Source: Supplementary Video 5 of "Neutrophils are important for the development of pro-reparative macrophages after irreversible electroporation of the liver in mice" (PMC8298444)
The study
The authors apply irreversible electroporation (IRE; short, strong electric pulses, 1500 V/cm, that kill cells without heat) to the left liver lobe of mice. They follow the tissue injury and the innate immune cells by intravital imaging and flow cytometry.

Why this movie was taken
It is one of a series filmed at baseline and at several times after IRE; this one is 4 hours after IRE. The mouse is an anaesthetised LysM-eGFP reporter, with the liver lobe exteriorised under a vacuum window and imaged with a laser tuned to 920 nm and a 25x objective. Green: neutrophils (LysM-eGFP). Red: microvasculature (intravenous anti-PECAM-1-PE, endothelium). Blue: SYTOX Blue, nuclei of dead cells. Thin coloured lines appear to be cell tracks, coloured by time (blue early, red late, per the colour bar). Single panel, scale bar 50 µm; the printed clock runs from 0 to about 14 min 48 s.

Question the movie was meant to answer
How do neutrophils move in the treated liver at this time, where are they relative to the microvessels, and what is the state of the vessels and the surrounding cells?

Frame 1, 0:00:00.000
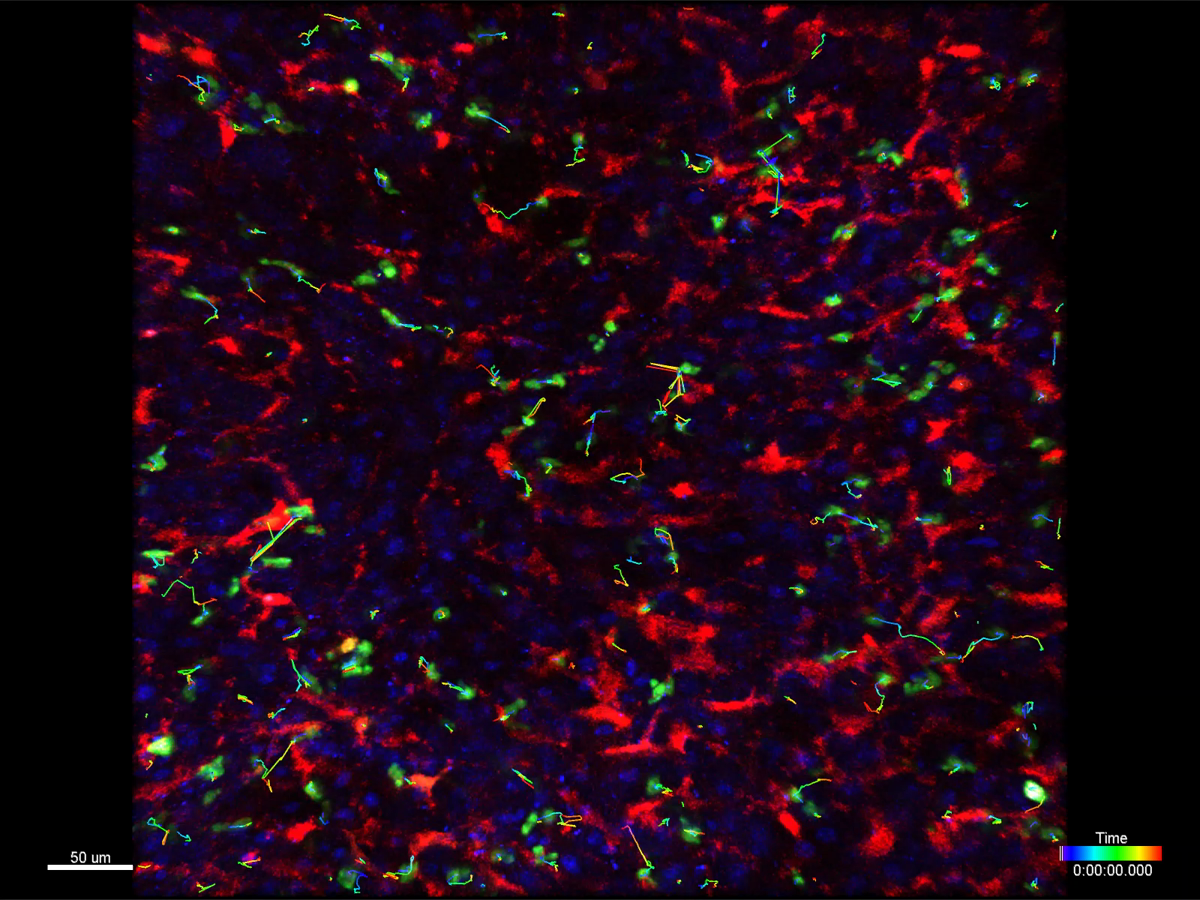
The liver lobule is built from plates of hepatocytes separated by sinusoids, narrow capillaries lined by fenestrated endothelium. Neutrophils normally pass through these vessels with the blood, and few stay. IRE permeabilises cell membranes beyond repair, and the dying cells release danger signals that can recruit neutrophils. The movie asks how those cells move four hours later, and whether they still follow the vessels.

The parenchyma already looks extensively killed: SYTOX Blue, which intact membranes exclude, marks rounded nuclei throughout the field, many spaced and sized like hepatocyte nuclei, though faintly. The state of the microvasculature is harder to read. Anti-PECAM-1 labels isolated segments and irregular clumps with wide weak gaps, but the untreated liver in the same series looks similarly discontinuous, so this pattern alone does not show vessel damage. Gaps could be weakly labelled sinusoid, vessel out of the focal plane, lost perfusion or lost endothelium.

More than a hundred LysM-eGFP cells or small groups, presumably mostly neutrophils, occupy the field, about five times as many as in the baseline movie, as expected after recruitment. Some lie along labelled segments, others where PECAM-1 is weak, so whether they have left the vessels is unresolved. The tracks are drawn for the whole recording already; most are short and tortuous, suggesting local crawling rather than flow. The straight, repeatedly reversing ones are probably linking errors between neighbouring cells.

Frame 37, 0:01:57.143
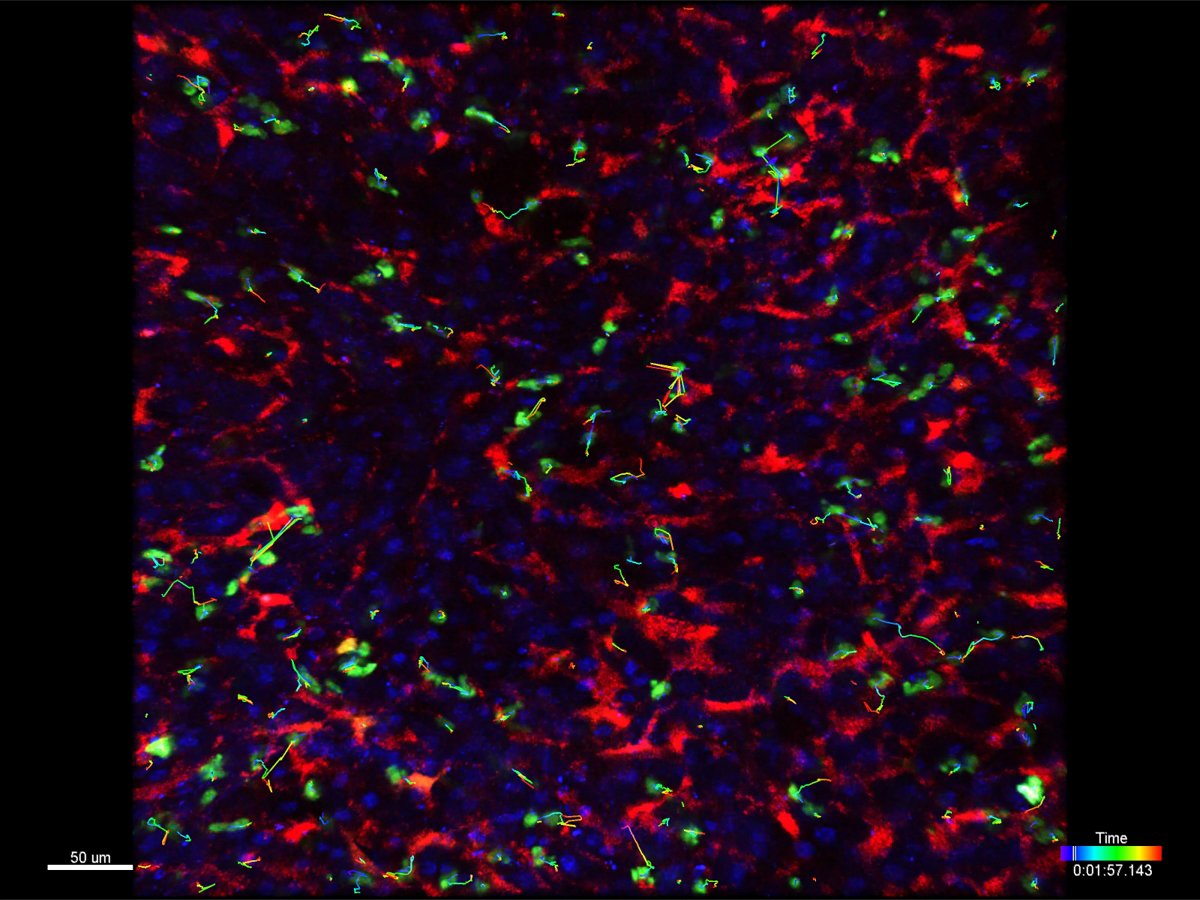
Neutrophils are crawling locally over this two-minute interval, and few cover much ground. Most LysM-eGFP cells remain within about a cell length of where they began, while their outlines lengthen, round up or shift. One cell in a sparsely labelled region stretches its front along what becomes its path while its rear stays put, so its centre moves only about 3 µm. Another, long and thin at first, draws in its tail and shifts its bulk by about 14 µm, as a neutrophil does when it retracts its rear. A third leaves the end of a PECAM-1 fragment and moves about 6 µm into an unlabelled gap. These paces fit active, actin-driven migration, far slower than carriage by blood. Most cells stay near their groups, probably held by adhesion, physical trapping or strong local attractants; the movie cannot separate these.

The PECAM-1 segments and gaps keep their layout. No neutrophils are seen streaming through, but with images about 10 s apart fast cells would be missed, so this does not prove that flow has stopped. SYTOX Blue-positive nuclei brighten by roughly 15% across the whole field while PECAM-1 holds steady. A rise this uniform, mostly in nuclei already marked, suggests dye still loading into cells that were already permeable rather than a wave of new death, though a few late deaths could hide in it.

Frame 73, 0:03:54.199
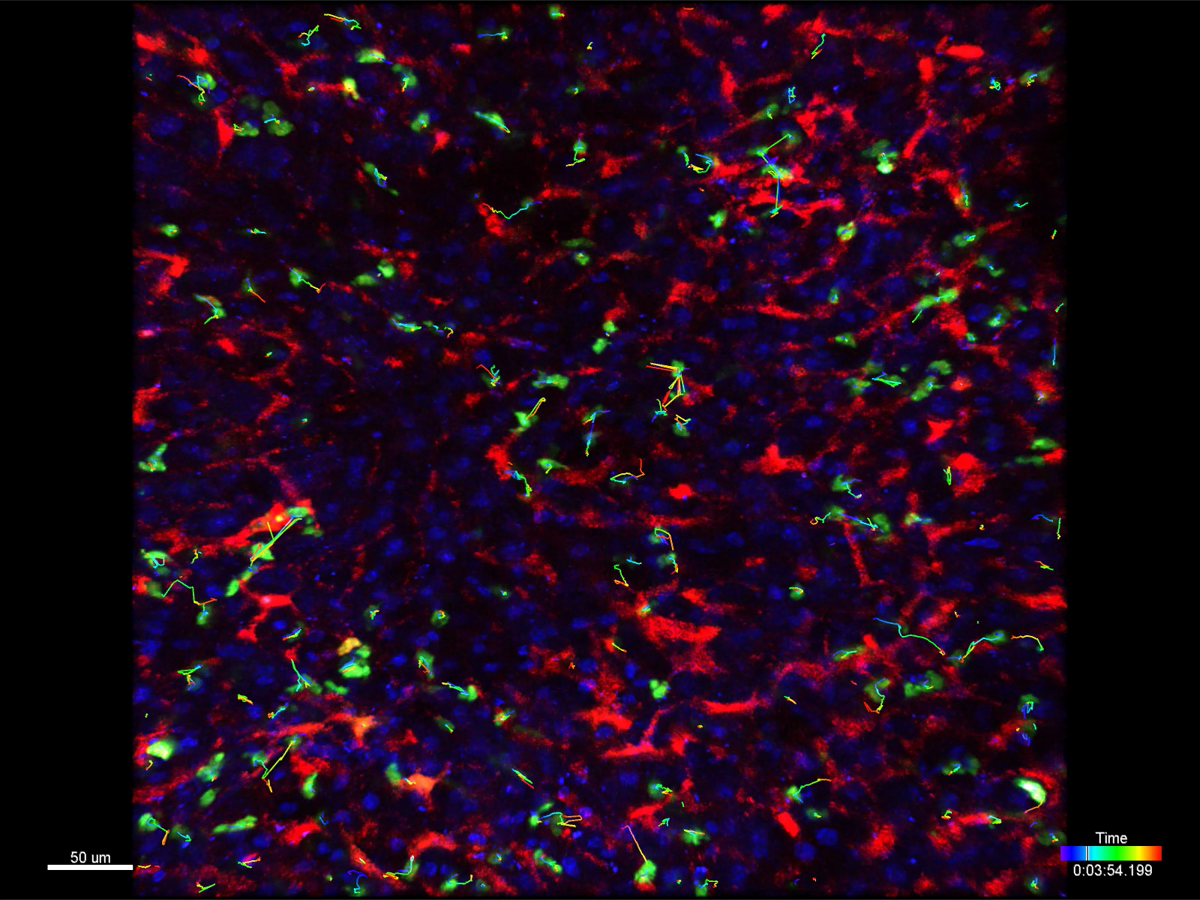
The neutrophils remain engaged in local, mostly confined motility, with no coordinated advance toward one site or along the vessels. The cell that had stretched in the sparsely labelled region now pulls in its rear, and its body follows its front by about 10 µm, or 5 µm per minute: extension first, then traction and retraction, the usual cycle of amoeboid crawling. The cell that drew in its long tail pauses, so runs and stops differ from neighbour to neighbour. Near densely labelled vessel segments, one cluster gains a bright, rounded, compact cell at its edge; a cell drawing in could do this, but so could movement into the focal plane. Clustering signals such as leukotriene B4, known from other injuries, cannot be tested here.

The discontinuous PECAM-1 pattern persists. SYTOX Blue nuclei brighten by roughly another 15%, again across the field, while PECAM-1 changes little. Continued dye loading into already permeable cells explains this better than focus or a local burst of killing. Some faint nuclei also become distinct, and the movie cannot tell whether those cells lost their membranes late or were simply slow to stain.

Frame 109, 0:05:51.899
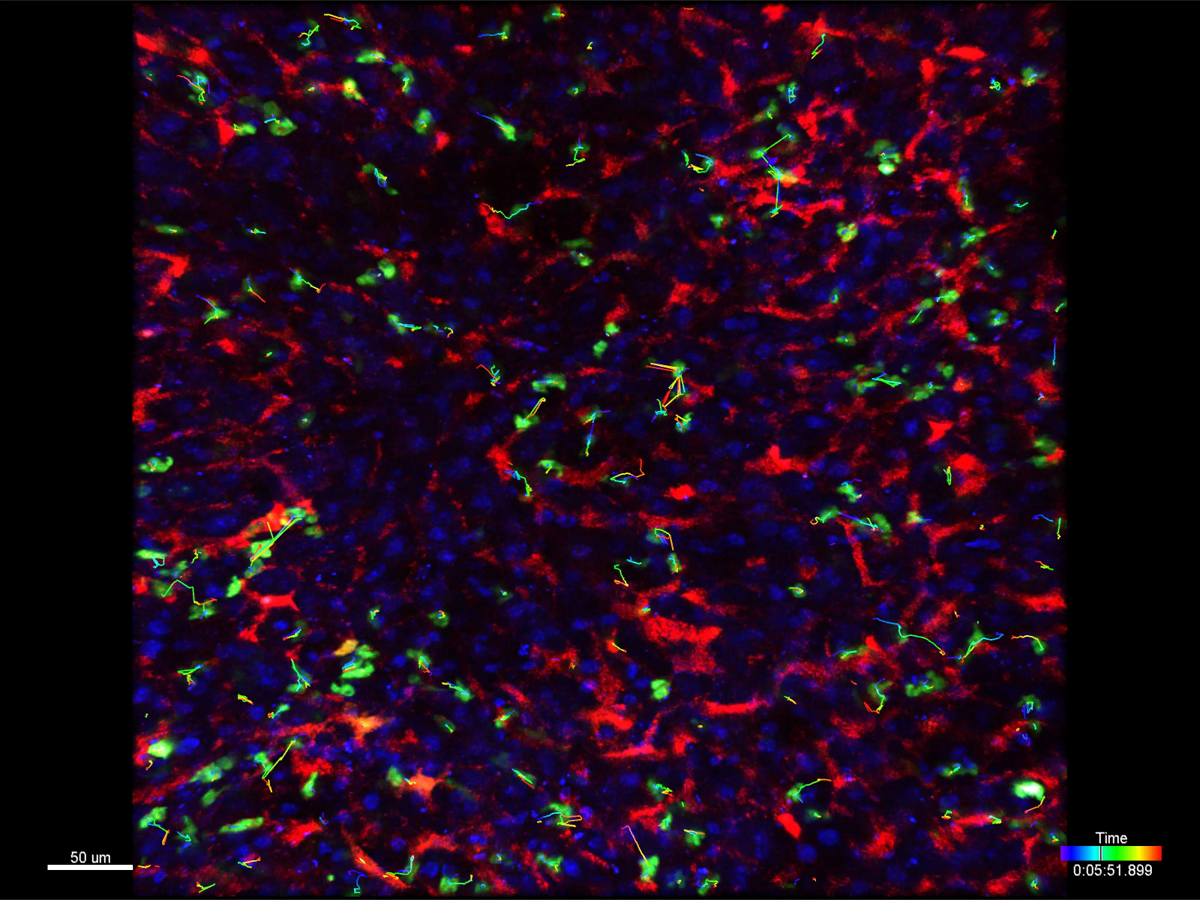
The neutrophils are still crawling slowly and independently, and most change shape more than position. The LysM-eGFP cell in the sparsely labelled region moves on by another 9 µm, about 4–5 µm per minute, and broadens at its front. A second cell keeps crossing the unlabelled gap between two PECAM-1 fragments, covering about 7 µm. Their continued progress shows that at least some cells can sustain polarised migration in tissue full of dead cells. Elsewhere, clustered cells spread or become more compact without dispersing, so low displacement probably reflects local retention more than general loss of motility.

One very bright cell near the edge of the imaged field contracts from a curved to a rounder outline. Its signal overlaps in all channels, so it could be a neutrophil that has taken up debris or is dying, but its saturated brightness makes detector bleed-through or autofluorescence equally possible.

The PECAM-1 fragments stay in place, with no sign of vessel repair or further collapse. The rise in nuclear SYTOX Blue levels off and the nuclei keep their arrangement, as expected if dye loading is nearly complete and the injury is largely established on this timescale.

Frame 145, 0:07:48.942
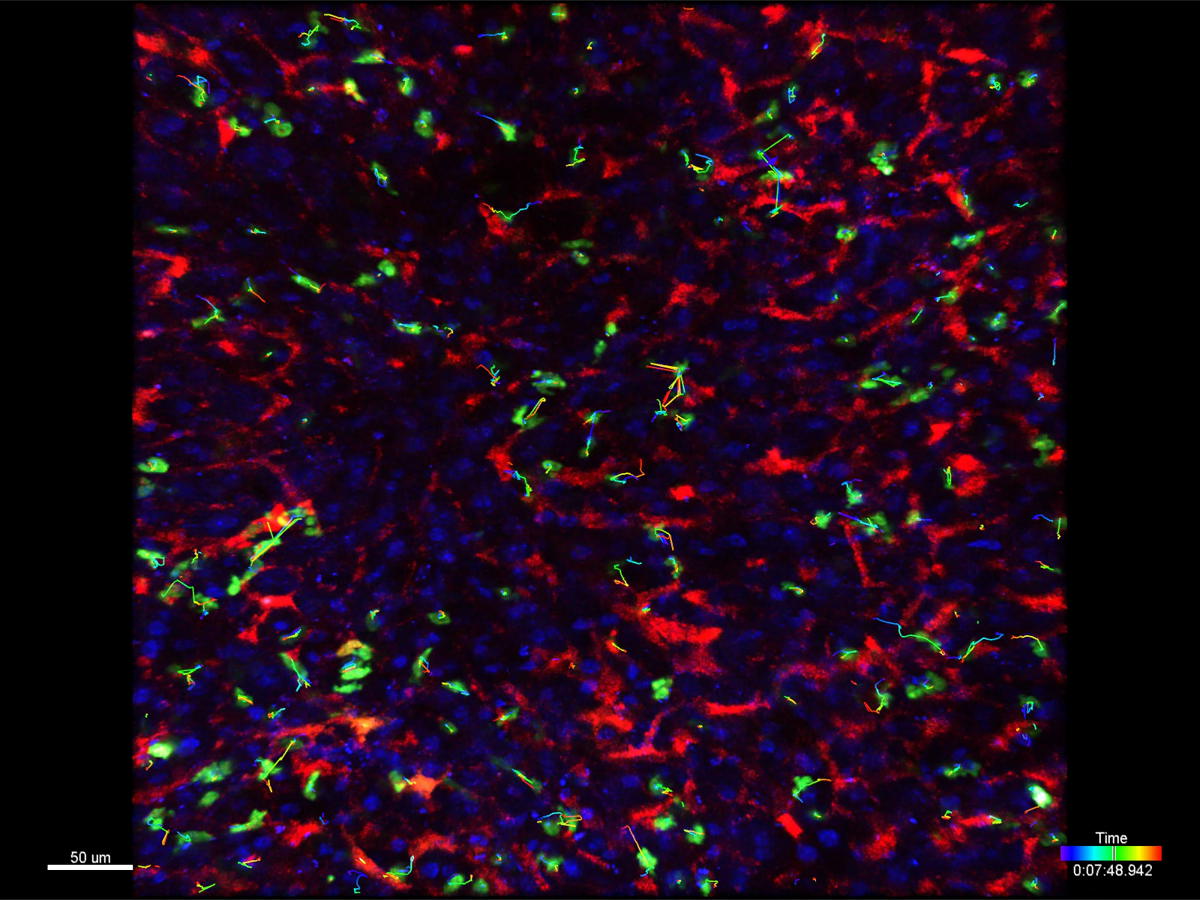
The neutrophils are mostly retained, but single cells switch between stopping and running. The LysM-eGFP cell followed so far in the sparsely labelled region stops, moving less than 1 µm as its front becomes broad and blunt. Neutrophils in other tissues commonly alternate runs with stops while they reorient or adhere; a physical obstacle would give the same result. Meanwhile another neutrophil brightens as it stretches and runs about 15 µm, near 8 µm per minute, along a curved line beside a PECAM-1-labelled area. A narrow channel such as a sinusoid would guide it this way, but no lumen is seen. The gap-crossing cell continues by about 7 µm. A packed group near dense PECAM-1 fragments holds its place as its members rearrange, which argues against these groups being inert debris.

The very bright cell at the edge of the imaged field becomes smaller and shifts by roughly 7 µm while nearby vessel fragments stay put. That favours a motile cell over stationary autofluorescent debris.

The PECAM-1 pattern and SYTOX Blue-positive nuclei keep their layout, so the neutrophils' changing activity is not accompanied by visible new vessel damage or a new wave of death.

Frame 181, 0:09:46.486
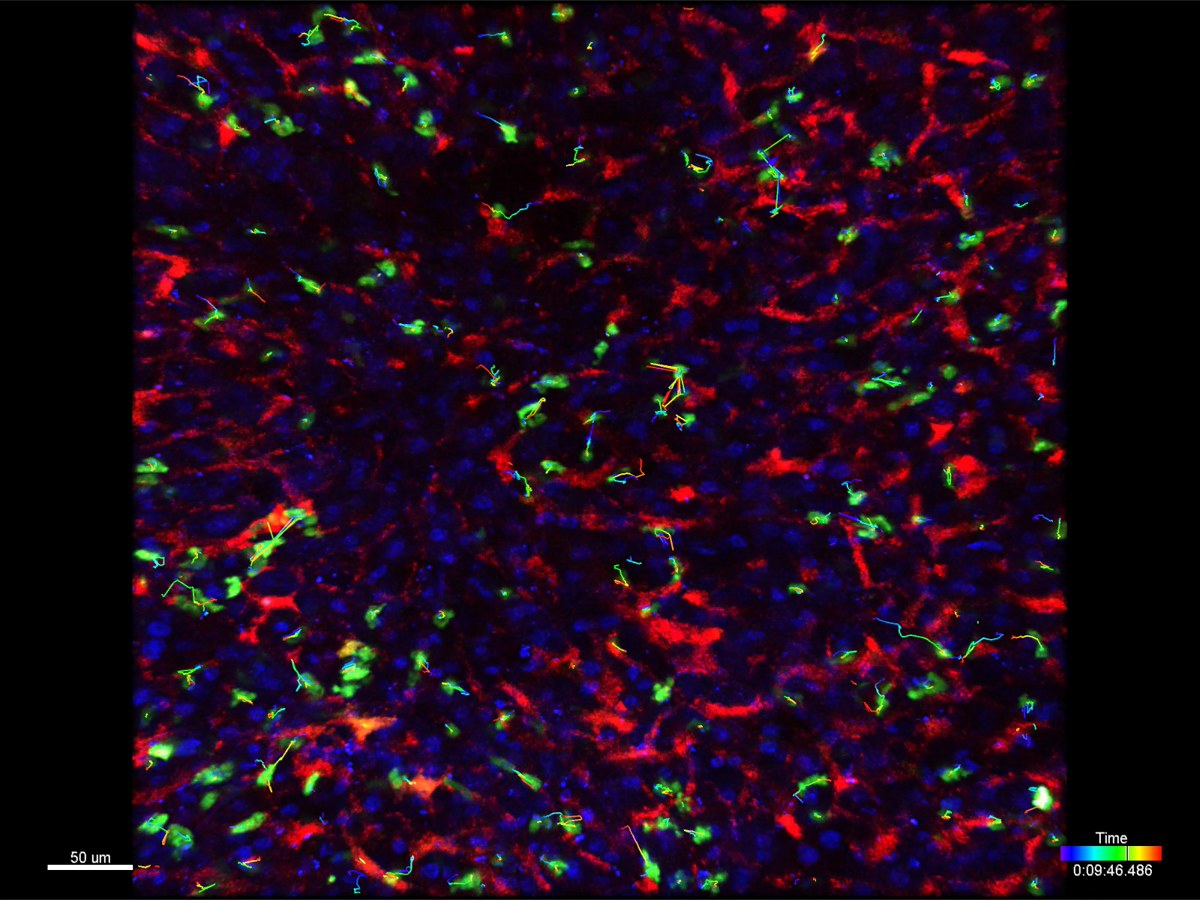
The neutrophils remain in a stop-start, local searching state, and each cell keeps its own timing. The cell that stopped in the sparsely labelled region stays compact with less than 1 µm of net advance, which extends its pause but cannot distinguish adhesion from obstruction. The gap-crossing cell moves on by about 7 µm and comes up against the PECAM-1 fragment on the far side. The neutrophil that had been running along a curved line covers about 10 µm more and then halts where the labelled endothelium begins. Other cells simply remodel: beside a dense PECAM-1 fragment, a stretched LysM-eGFP cell shortens into a rounder body, and a neighbour comes into contact with a packed column of neutrophils. Such independent changes fit local actin remodelling better than shared drift or flow.

The very bright cell at the edge of the field is compact and still present; its identity remains open. Two stellate bodies with overlapping LysM-eGFP and PECAM-1 signal hardly move. They may be neutrophils lying against endothelium, or resident macrophages that captured antibody: dim GFP in this reporter marks macrophages and monocytes, while bright GFP marks almost only neutrophils (PMC7527534).

Some PECAM-1 segments and SYTOX Blue nuclei look sharper, but a slight focus change would explain this without vessel recovery or new death.

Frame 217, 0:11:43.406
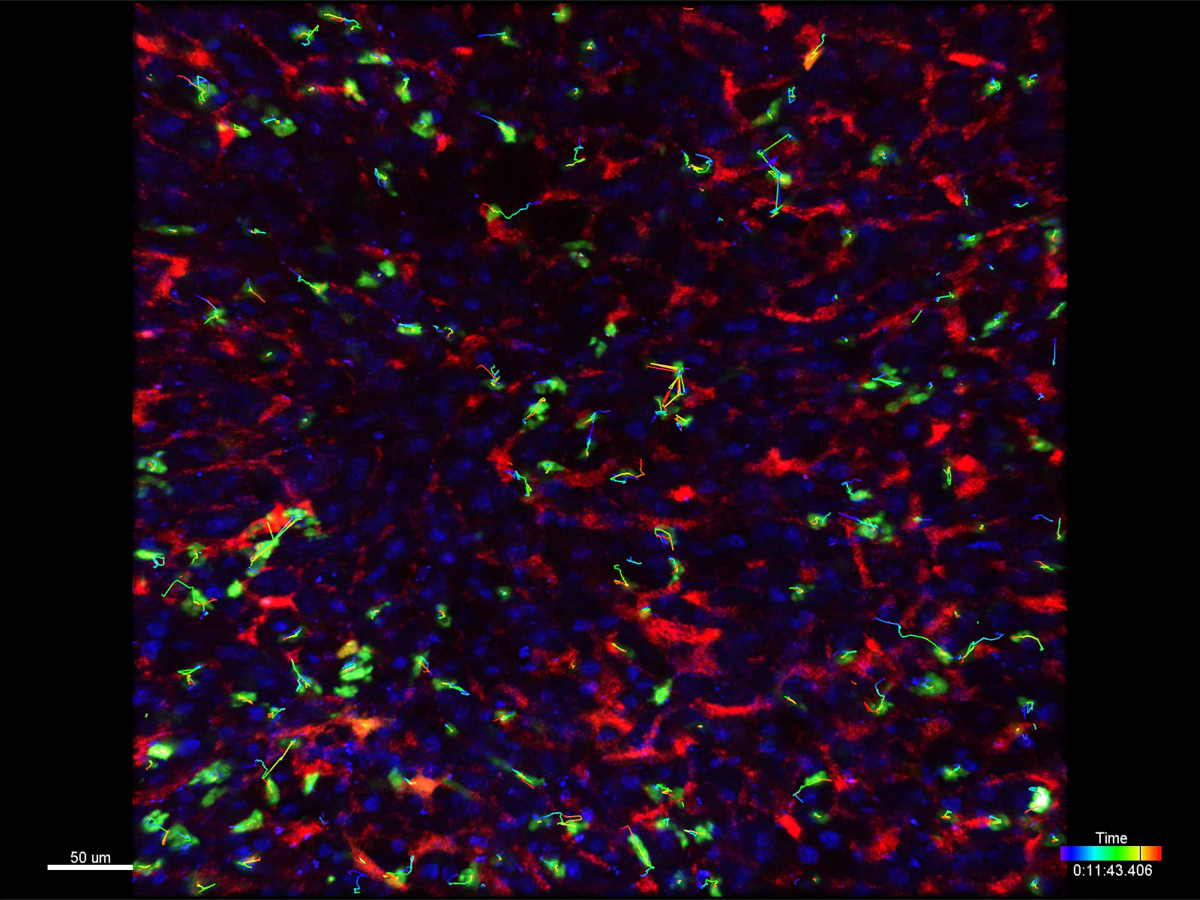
A neutrophil near the SYTOX-rich lower part of the field starts a run: after minutes of reshaping beside a PECAM-1 fragment, it draws out into a straight body about 20 µm long and shifts its bulk by about 12 µm away from that fragment into a weakly labelled space. It had probably been held by the vessel wall or by local cues, and this release shows that retention is not paralysis. Most others still repolarise without travelling far. Near the sparse region, one cell shifts by roughly 6 µm until its signal lies against a vessel fragment; overlap in this projection or plane does not show whether it is inside or outside the vessel. The cell that stopped earlier shows no renewed run.

The very bright cell at the edge of the field broadens slightly in place, so progressive shrinkage is not supported and death is not demonstrated.

In one densely labelled vessel region PECAM-1, SYTOX Blue and LysM-eGFP all fade together by about 10–20%. Vessel loss would not also dim dead nuclei, so that region is probably sliding out of the focal plane. Elsewhere the PECAM-1 pattern and dead nuclei keep their layout.

